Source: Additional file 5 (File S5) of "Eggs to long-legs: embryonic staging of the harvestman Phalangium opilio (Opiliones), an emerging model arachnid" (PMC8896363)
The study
The authors build a staging system for the daddy-long-legs Phalangium opilio, following clutches from egg laying to adulthood with time-lapse imaging, confocal microscopy, in situ hybridization and antibody staining. Eggs are laid in clutches that develop nearly synchronously; each is almost spherical, with a thin, opaque chorion and a thick, transparent vitelline membrane.

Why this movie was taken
It documents the end of embryonic development and the passage to the hatchling, which the authors call the postembryo. A single greyscale field shows several eggs, some cut off by the edges. No fluorescent marker, genotype or treatment is mentioned. Successive frames are 10 s apart; 207 frames cover about 34 min. Printed scale bar 500 µm; no clock is printed. The microscope, medium, temperature, exact egg age and whether the chorion was removed are not stated for this movie.

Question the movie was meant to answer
What happens to the eggs and the animals inside them around hatching, and how quickly?

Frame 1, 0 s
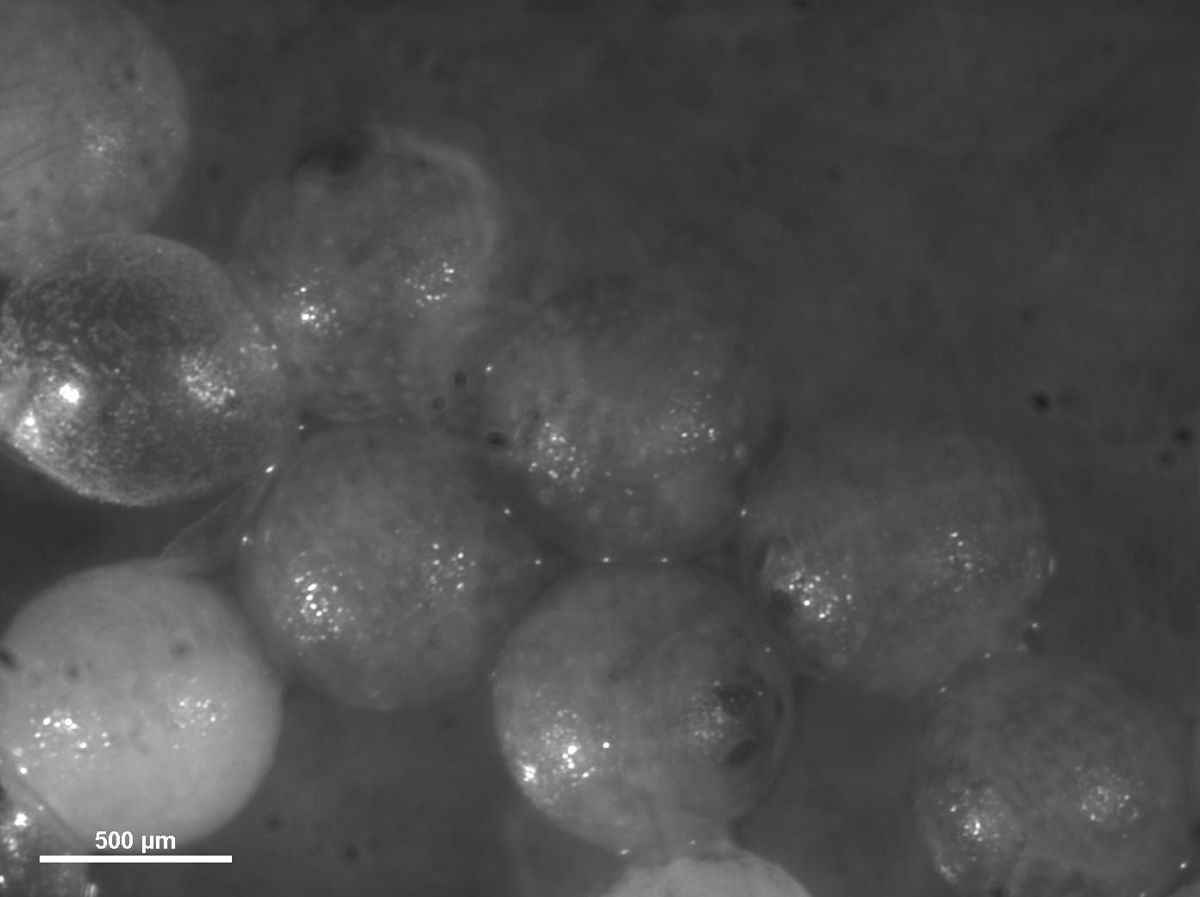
The system is a clutch of harvestman eggs close to hatching. Each egg, roughly 0.75 mm across by the scale bar, holds one embryo pressed against a thick transparent vitelline membrane, with a thin opaque chorion outside it unless that has already cracked or been removed. From work on this and related species, a late embryo has a yolk-filled body, long legs folded against its underside, pigmented eyes and an egg tooth on the head. Hatching probably combines egg-tooth tearing with muscle contraction and haemolymph pressure, which push the body through the rupture and straighten the legs. The movie asks how abruptly this happens and whether siblings hatch together.

At the start, the animals are still confined, since their outlines stay round. In the lower central egg, two neighbouring dark patches are probably the pigmented eyes, placing that embryo late in development, and faint curved lines beside them could be folded appendages. The uppermost complete egg also has a dark patch at one edge, perhaps eye pigment. The pale rim on its outer side is probably mostly an out-of-focus highlight, because a similar faint patch overlaps the neighbouring upper middle egg, so it is no evidence of an opening. The uniformly pale and coarsely granular eggs may differ in stage, viability or chorion state. The paired glint clusters are lamp reflections, not anatomy.

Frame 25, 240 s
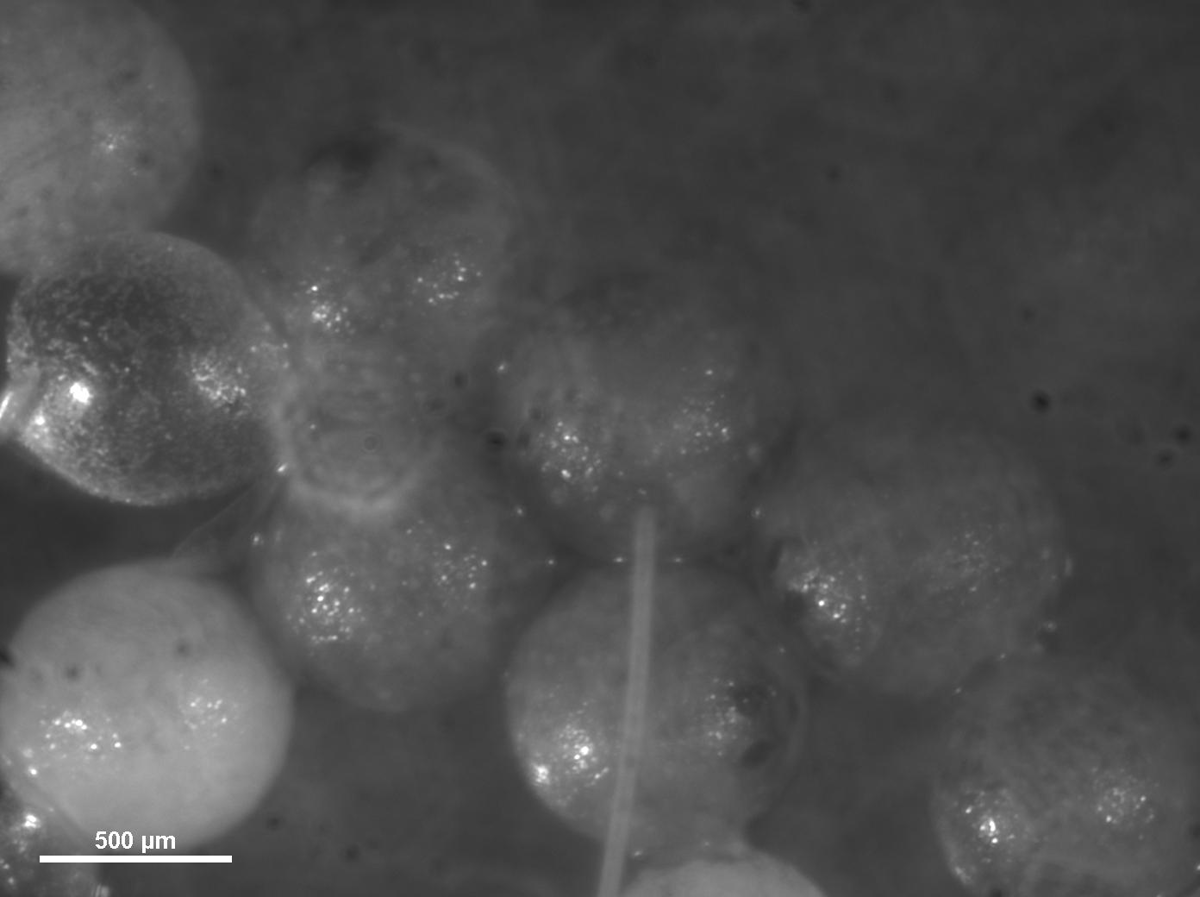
No animal has begun to hatch: the embryos lie still in closed eggs through the first four minutes. Each egg keeps its outline and surface pattern, and the only shared movement is a sideways shift of the whole clutch by up to about 30 µm, which need not come from any embryo. The pale, angular patch that brightens from about 120 s where the uppermost complete egg meets the left central egg is probably an out-of-focus highlight, not tissue being pushed out, because patches of the same six-sided shape and size also come and go over empty background.

A free animal is probably probing the clutch from outside the field with one long leg. A slender rod about 55 µm wide reaches in beside the palest egg at 100 s, gently bowed, almost withdraws at 110 s, returns over the lower central egg by 160 s and touches or passes over the upper middle egg at 230 s. Repeated reaching and withdrawing fits a second leg, which other harvestmen use as an antenna to tap and probe surfaces (PMC8328409). It could belong to a sibling that hatched earlier, but no body or joint is in view and a handling tool is not excluded.

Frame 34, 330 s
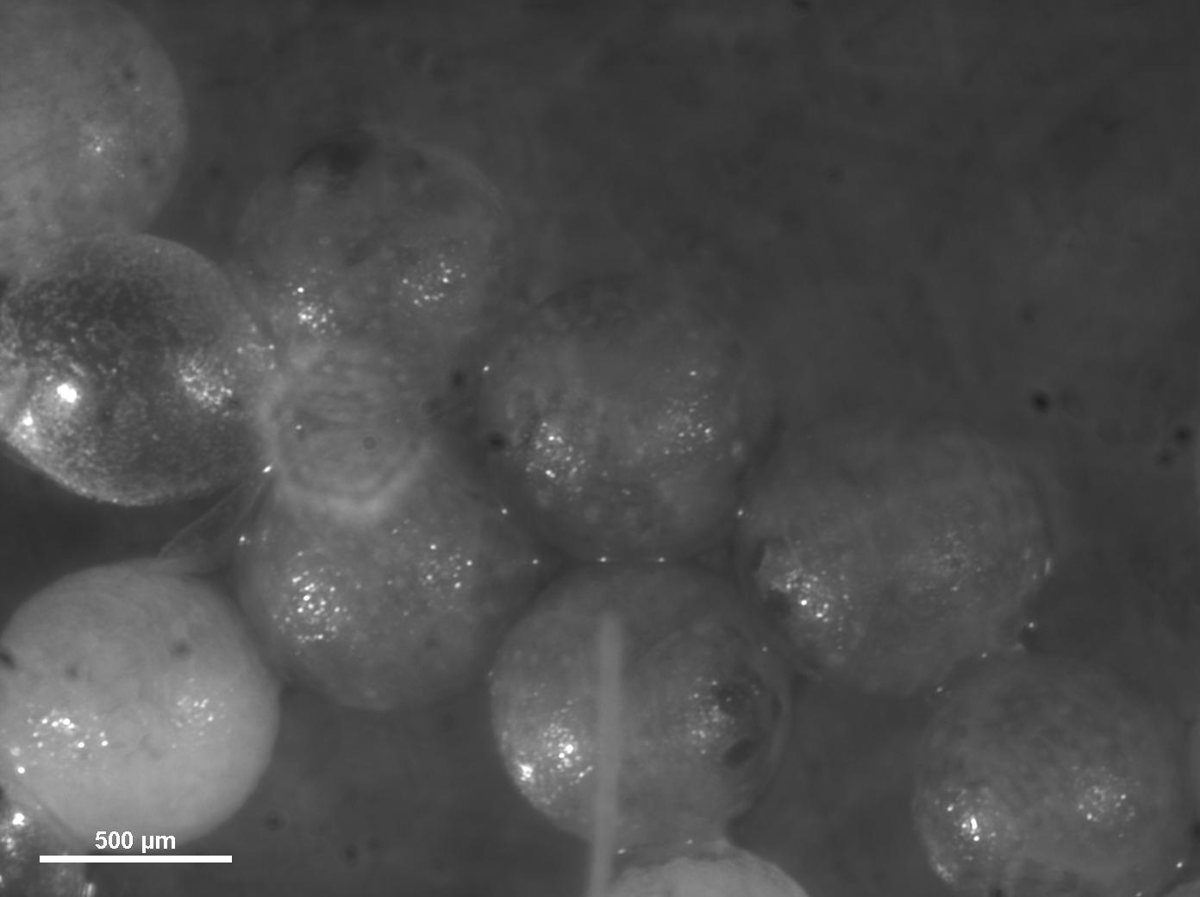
The embryos remain quiet and enclosed, so the only biological movement here is probably the leg of an animal outside the field. The slender rod withdraws in steps: it tilts sideways around 270 s, retreats by 280 s, pauses, then pulls back again between 300 and 320 s, about 0.28 mm in all. Stop-and-go retraction without bending fits a leg moved by muscles at a joint out of view, but a tool could move this way too.

The uppermost complete egg and its left central neighbour keep their outlines and patterns under the bright angular patch, and the dark patch in the uppermost egg does not move, so neither embryo is pushing out. The right-hand egg looks angular from about 250 s only because a similar out-of-focus highlight lies across its outer side. Its own round margin and fine parallel lines were there before and stay in place, so its embryo shows no effort either.

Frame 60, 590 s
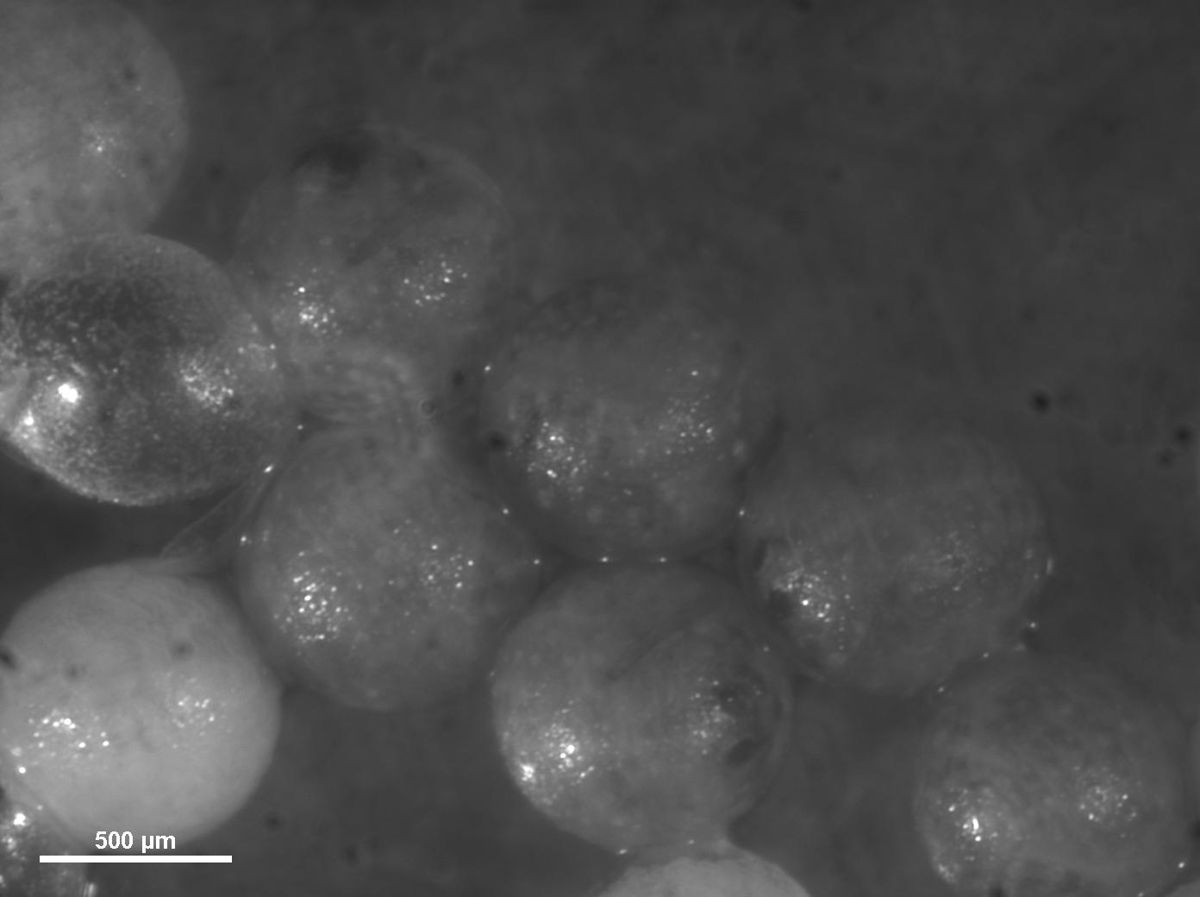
No embryo hatches or visibly moves in this interval. The angular highlight over the junction of the uppermost and left central eggs completes its six-sided outline by about 400 s and fades after 500 s, while both eggs beneath it keep their outlines and surface pattern and the dark patch stays in place. Nothing was therefore pushed out and nothing drew back. The late embryos can stay still for many minutes before hatching.

The probing rod makes its longest reach. It returns by 370 s, holds across the lower central egg to 450 s, then at 460 s extends roughly 1.7 mm across the clutch, thin and blurred above the eggs, and is gone 10 s later. That long, quick reach suits the extended second leg of a free harvestman, perhaps straightened partly by haemolymph pressure. A postembryo of this species, in the same study's moulting movie, has a second leg with a long, thin, nearly unjointed outer stretch of comparable length. No body is visible to rule out a tool.

The right-hand egg looks evenly round again once the highlight over it fades, and it remains closed, as do the others.

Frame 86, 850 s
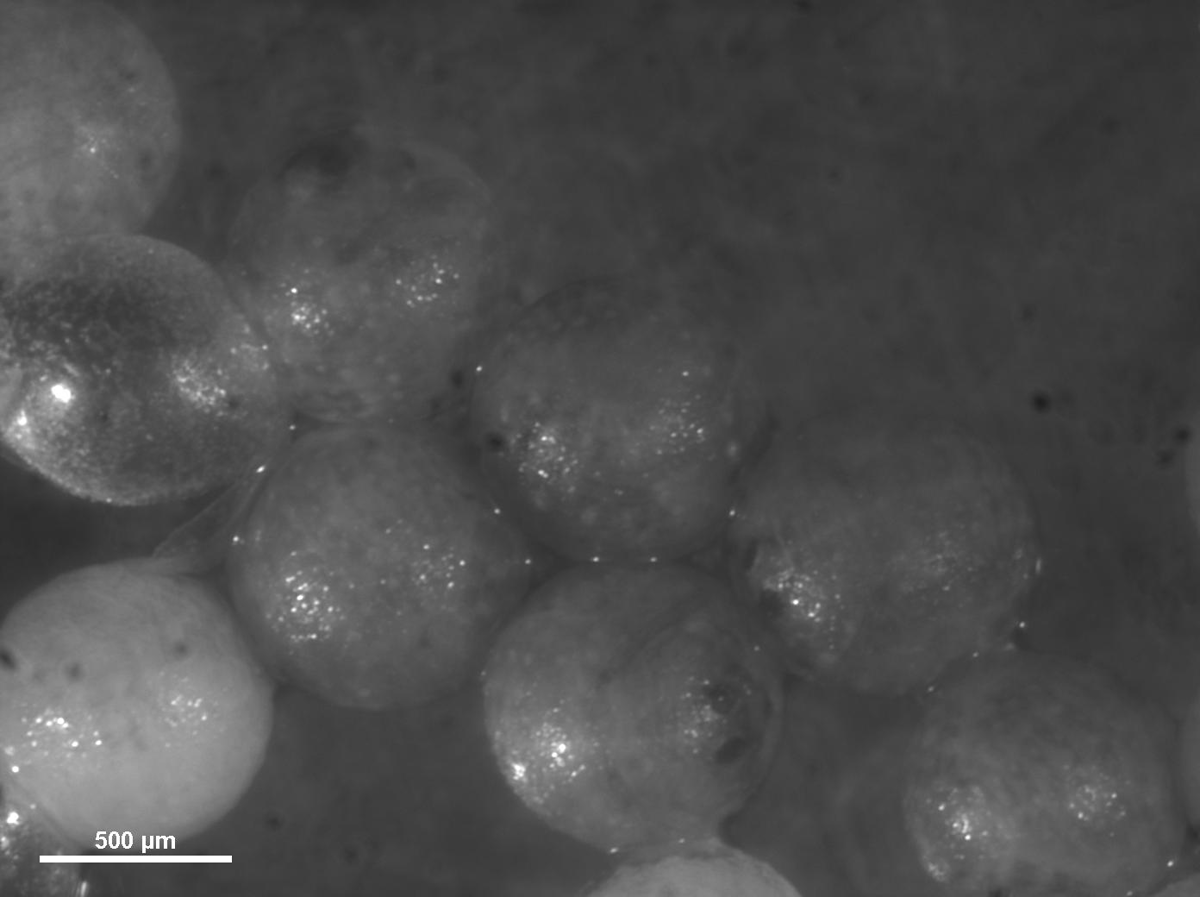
One embryo probably begins to stir, very slowly, while its siblings stay still. The upper middle egg's fine surface pattern creeps away from its starting arrangement: its match to the first frame falls from about 0.9 to 0.8 by 850 s, while the left central and uppermost eggs hold near 0.9. No single step is visible, so slow shifting of yolk-filled tissue or of the body against the membrane is likely, although a slight tilt of the egg could contribute.

No animal gets out. The last of the angular highlight over the uppermost and left central eggs fades by about 720 s, leaving the same narrow wrinkled band at their contact that was there at the start. The uppermost egg keeps its dark patch and outline. In the lower central egg, the presumed eyes keep their spacing, so that embryo shows no clear turning. The clutch moves slightly back and forth as a unit, which need not come from any embryo. The rod does not return.

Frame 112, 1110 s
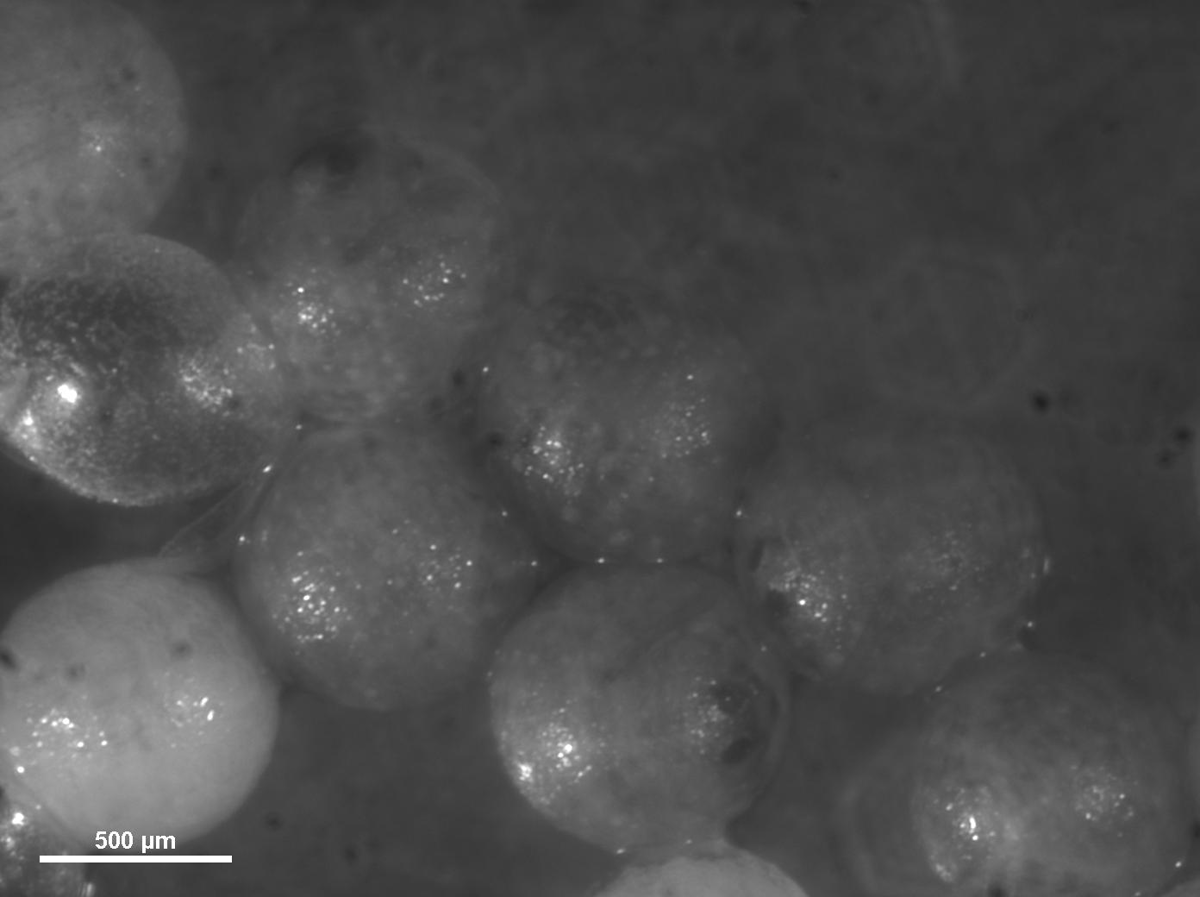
The upper middle embryo makes its first clear movement. After a further slow drift of its surface pattern, a burst at 1020-1040 s rearranges the egg's face in three successive frames, and by 1070-1110 s pale globules stand out around a dark upper area. It then lies still for about 70 s. None of its neighbours changes pattern at the same time, so refocusing of the whole view cannot explain it. Muscle contraction probably turns the body or shifts yolk-filled tissue against the membrane, though no eye or appendage is visible yet and rolling of the egg remains possible.

A small animal with several thin projections, probably legs, passes through: it shows at the edge of the dark granular egg at 920 s, in the crevice below it at 930 s and beside the palest egg at 940 s, then is gone. Its visible body is only about 0.15-0.2 mm across, far too small to be a hatchling from a 0.75 mm egg, so it is probably a mite. It could not supply the much longer rod seen earlier. The presumed eyes in the lower central embryo keep their spacing, and no embryo hatches.

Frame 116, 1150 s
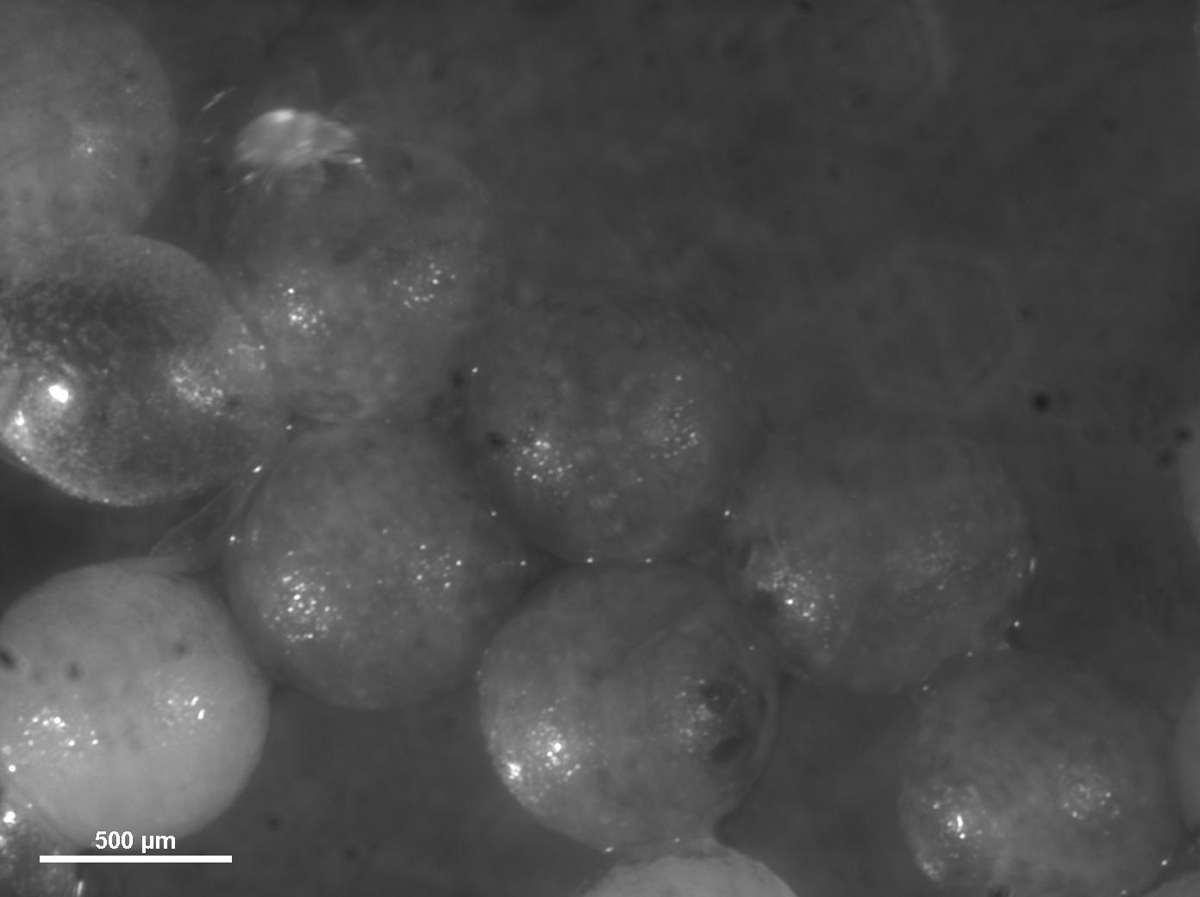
The upper middle embryo moves again in a short burst at 1120-1130 s, about 80 s after the last. The dark area leaves its upper face and pale globules spread over the middle, a new arrangement rather than a return to the old one, while neighbouring eggs keep their patterns. The embryo is probably turning stepwise by muscle contraction inside an intact membrane.

A mite-like animal also crosses the clutch. It appears at 1130 s between the palest and lower central eggs. By 1140 s it is on the upper rim of the dark granular egg, where its compact oval body and short projecting legs or bristles are clear, and by 1150 s it stands over the dark patch of the uppermost complete egg. Its body is about 0.3 mm long, too small and short-legged for a harvestman hatchling. If it is one individual, it covered roughly 1.6 mm in 10 s, then slowed to about 0.4 mm. It may be the earlier visitor, which was seen more end-on and could have looked smaller. It is probably foraging, but no feeding or egg damage is visible. The clutch's shared shift says nothing about embryo movement.

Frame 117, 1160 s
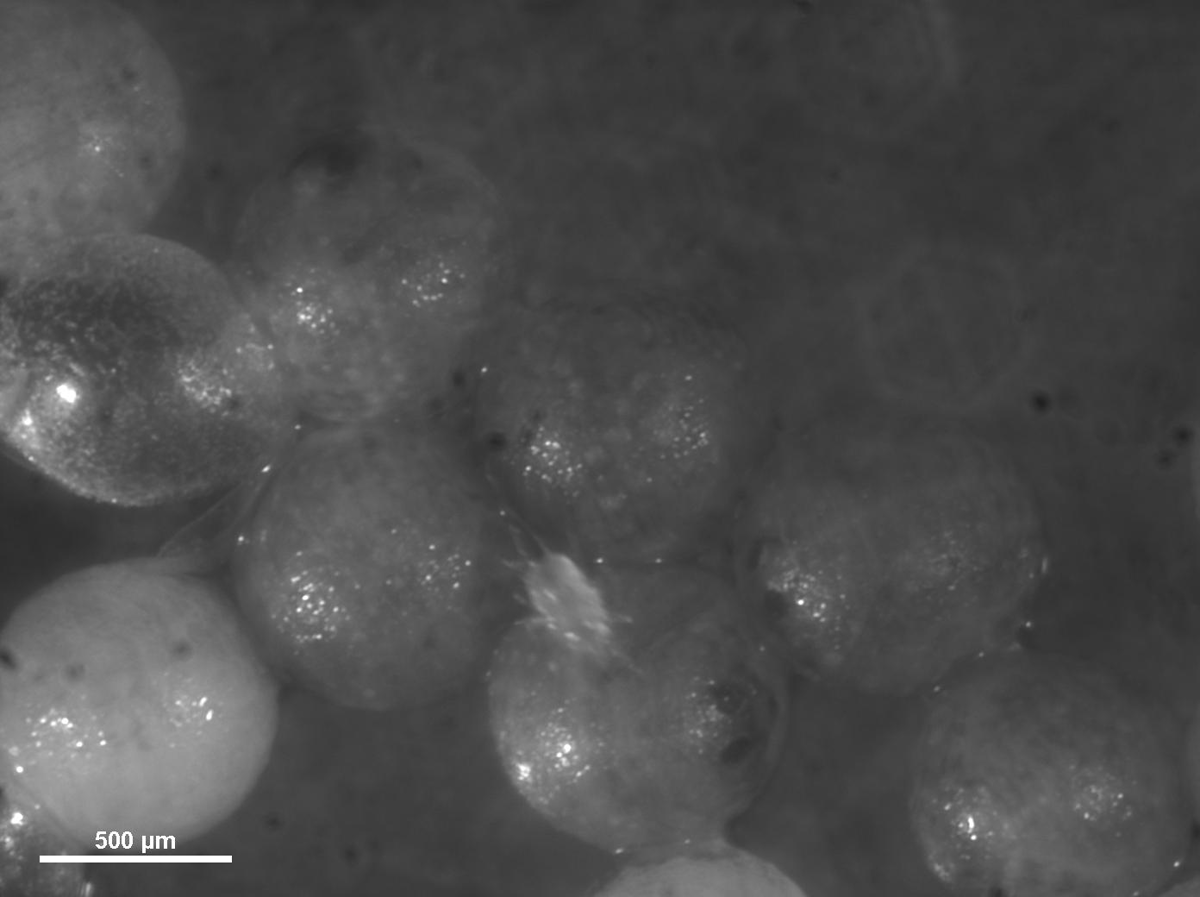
The mite-like animal leaves the uppermost complete egg and runs back into the middle of the clutch, while every embryo stays enclosed. It now straddles the crevice where the upper middle, left central and lower central eggs meet, about 1.4 mm from its last position. That is roughly five body lengths in 10 s, matching its earlier fast step, so one individual alternating runs with slower searching is likely. Its compact body, about 0.3 mm long, and short spreading legs again fit a mite rather than a harvestman hatchling. Crevices between eggs could offer fluid, debris or fungal growth to feed on, but no feeding is visible.

The egg it has just left keeps its dark patch and outline, with no puncture or leak, so the visit did no obvious harm. The presumed eyes in the lower central embryo keep their spacing. The eggs shift together by about 25 µm, which shows no embryonic movement.

